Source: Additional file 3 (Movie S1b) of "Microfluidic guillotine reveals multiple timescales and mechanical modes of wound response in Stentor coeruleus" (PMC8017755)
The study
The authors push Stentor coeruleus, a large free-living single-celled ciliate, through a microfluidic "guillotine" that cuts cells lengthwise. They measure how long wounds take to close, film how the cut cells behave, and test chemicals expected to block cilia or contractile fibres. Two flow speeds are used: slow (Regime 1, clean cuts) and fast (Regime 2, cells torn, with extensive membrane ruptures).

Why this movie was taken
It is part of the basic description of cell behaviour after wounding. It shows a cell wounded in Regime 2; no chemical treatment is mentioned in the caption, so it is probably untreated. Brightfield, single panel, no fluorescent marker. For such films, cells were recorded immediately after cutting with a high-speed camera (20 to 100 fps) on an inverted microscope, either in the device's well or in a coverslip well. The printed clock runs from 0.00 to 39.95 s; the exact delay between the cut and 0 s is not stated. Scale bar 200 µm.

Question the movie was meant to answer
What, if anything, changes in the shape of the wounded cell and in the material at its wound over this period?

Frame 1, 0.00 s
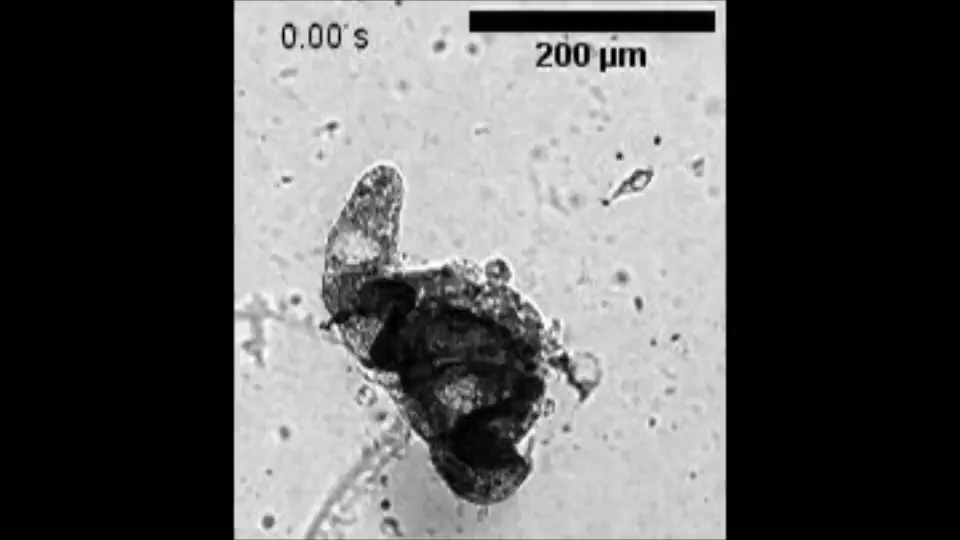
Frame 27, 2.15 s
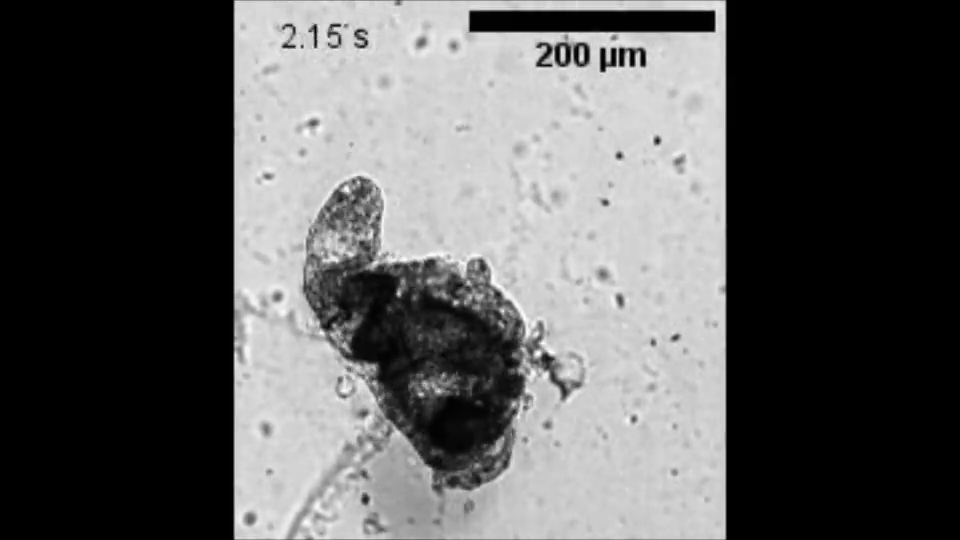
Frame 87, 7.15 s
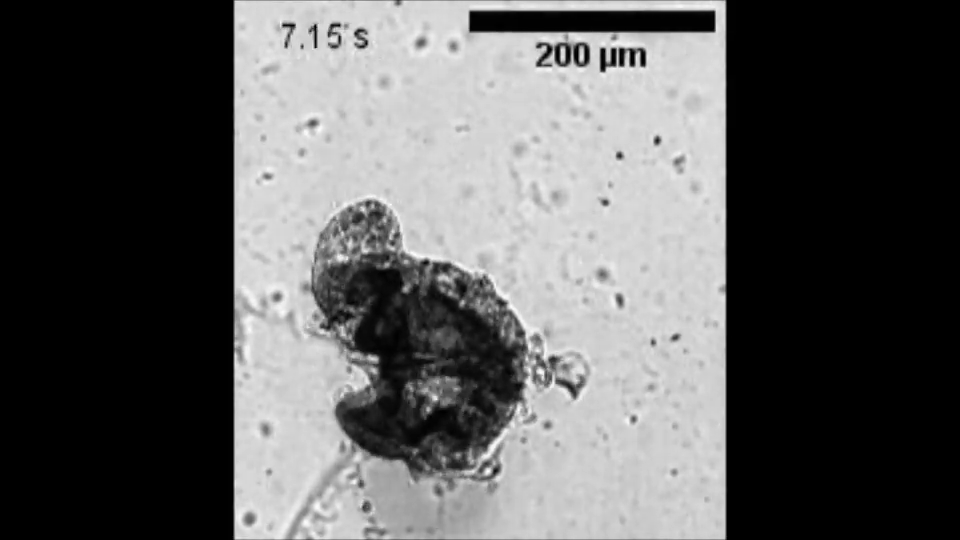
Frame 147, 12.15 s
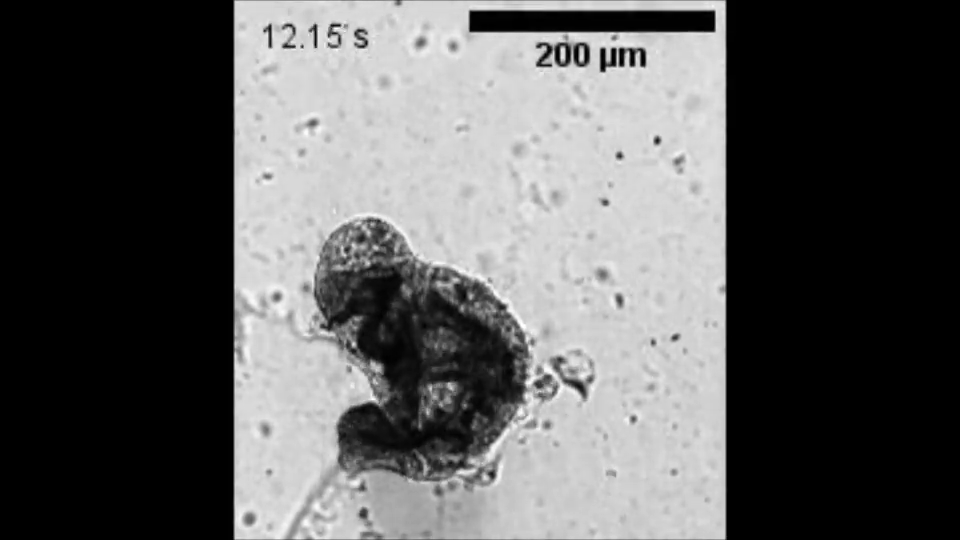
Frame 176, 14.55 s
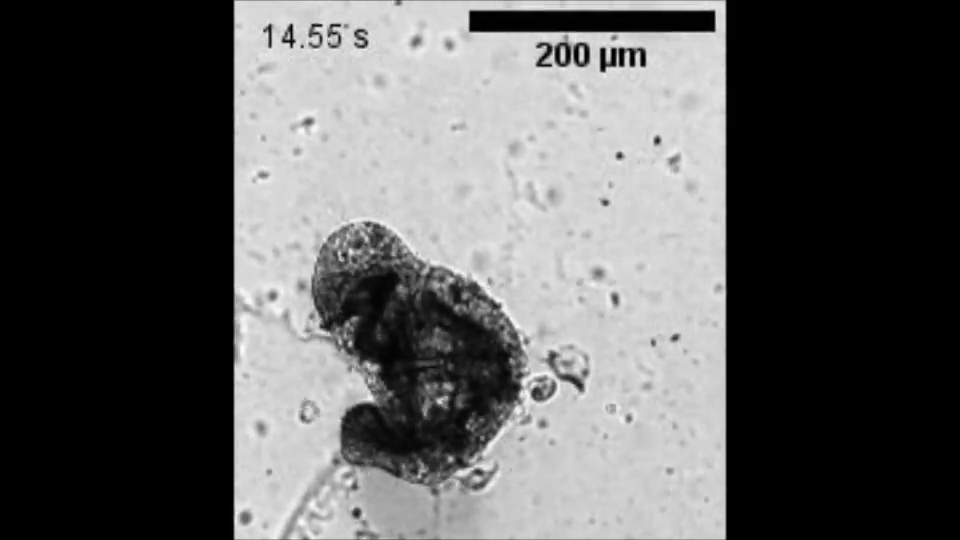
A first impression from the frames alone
The pigmented end repeats an ordered bending cycle; frame 1 may be a third matching phase. Seen: the dark lobe pushes out from one flank from about 4 s, holds until about 15 s and returns by 18-19 s as a cap with a corner overhanging the other flank. It opens to a pale granular taper by about 23-24 s. A dark lobe then comes out on the same flank from about 26 s, and the overhanging cap is back by 39.95 s. At 0.00 s this end already hooks toward the outer flank, much as it does near 19-20 s and 40 s. If that match is real, three similar postures lie about 20 s apart, and the steps run in one order (cap, taper, lobe on the inner flank, cap) and not as a simple reversal. Inference: the bend may travel around the body axis, or one end may turn under ciliary torque while the middle stays held. Continuous turning should wind up a neck, yet the waist reopens, so a travelling bend without net twist, or a twist that is released, fits better. Known: normal Stentor rotates as it swims and can bend, so the novelty would be a local slow cycle in torn cortex. Only two cycles are filmed.

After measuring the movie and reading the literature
Torn cell's dark end repeats its bends
In one filmed torn Stentor cell, one end goes through a similar ordered series of bent shapes twice in 40 seconds, about 20 seconds apart, while the middle of the cell shows no such repeat; how the end moves in depth, and what drives it, are untested.

Limits first: this is one cell, filmed for two passes, and none of three other movies shows the same thing. No depth information or drug treatment exists for this motion, so its geometry and cause are untested.

A Stentor torn in the fast guillotine regime is shown by its authors as an example of cytoplasm retrieval. The opposite, pigmented end does something they do not comment on. It starts as a cap overhanging one flank, opens to a pale granular taper, pushes a striped dark lobe from the other flank, and swings back to a cap. Then it does this again.

The recurrence is seen. Three stage moves shift cell and debris together and were removed. In a shift-tolerant comparison the end at 0 s matches 22 s at r=0.94, and at 19-20.5 s it matches 40 s at 0.93. Similarity of the end falls at 10 s lag and recovers at 20 s, while the middle and the pale end of the same cell only drift away. That argues against whole-cell rolling and looped footage. Full-rate frames place frame 1 on the same path.

The order of steps is less secure. Forward alignment beats reversal (0.894 against 0.837), but one return stroke resembles a reversed outward stroke almost as well as it resembles the other return. A stricter test, which allows no shift, found only slight recurrence and scored reversed strokes within a cycle above the forward matches. A repeated fold and unfold therefore stays open.

The motion itself is an inference. Tip granules followed from 20 to 36.7 s sway 16-21 µm and keep their places, while the flap reaches about 45 µm. By eye, no neck winds up. This favours a flap sweeping over a held core rather than an end spinning on its axis. But the tracks miss the fastest return strokes, some are weak, and the granules may be debris.

The nearest result is the source paper (PMC8017755): wounded cells repeatedly rotate, and nickel, which stops cilia, makes twisting and pulling rarer and slower. Ciliary pushing on a held end is the economical cause here, untested. Its filmed twisting cell swings about once a second when nearly free. Figure 3b contains frames of this cycle but marks only retrieved cytoplasm; Fig. 5 and the supplement's text do not mention it. Open-literature searches found no such cycle.

What remains new is a slow local recurrence in one wounded cell, probably a relative of a known wound motion. Minutes-long films with focus stacks, with and without nickel, would decide.

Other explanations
1. Axial turning of a loosely held end by cilia, i.e. a slow form of the paper's twisting mode (28%). For: same-order recurrence; a turning cup-like end would give lobe, cap, taper. Against: tracked tip granules do not circulate; no wound-up neck seen by eye. Not excluded: granule tracking misses the fastest strokes.

2. Reciprocal fold and unfold, repeated, e.g. contraction-type folding that relaxes (20%). For: the high-pass test favours reversed pairs within a cycle; return 1 resembles reversed outward 2 nearly as well as return 2 (0.889 against 0.903). Against: shift-tolerant forward order 0.894 against 0.837, and outward 1 matches outward 2 best.

3. Whole-cell rolling (under 2%). Against: mid-body and upper lobe do not recur.

4. Stage motion, splicing or looped footage (under 1%). Against: stage steps were removed; the pale lobe and debris change steadily meanwhile.

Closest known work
Nearest: PMC8017755 (opened; the source). Same: repeated, cilia-dependent rotation of part of an anchored torn cell. Differs: there the less wounded body rotates and pinches off spilled cytoplasm, and the filmed example swings about once a second once nearly free; here one end recurs at 20-22 s and nothing detaches from that end. Left as new: a slow local recurrence in one cell classed as cytoplasm retrieval.

PMC8511388 (passages opened; Stentor regeneration review): discusses rotated cortical fragments and asks whether rotational motion helps realignment; no seconds-scale cycle found.

PMC7017328 (passages opened; ciliary flows around adhered, regenerating Stentor): body cilia beat intermittently; no bending cycle found.

PMC9663998 (title and opening only): behavioural modes of Stentor.

PMC13525611 (title and opening only): guillotine wounding with RNAi; survival.

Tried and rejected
Registration by mid-body phase correlation mis-estimated the third stage move and left a false step at frame 373; replaced by template registration. The first segmentation caught the black borders and was discarded. High-pass fixed-window comparison went against forward order; I weigh it less because it allows no shift and the body drifts, but it is reported and lowers the probability. Dense optical flow cannot separate overlapping front and back surfaces, so it does not distinguish spinning from bending. Flicker maps could not assign ciliary activity to the moving end: compression and edges dominate. Ellipse tracking of the twisting movie failed at about 58-61 s and was unreliable early; the 22-60 s window used for its period slightly overlaps that failure, and every second frame was used.

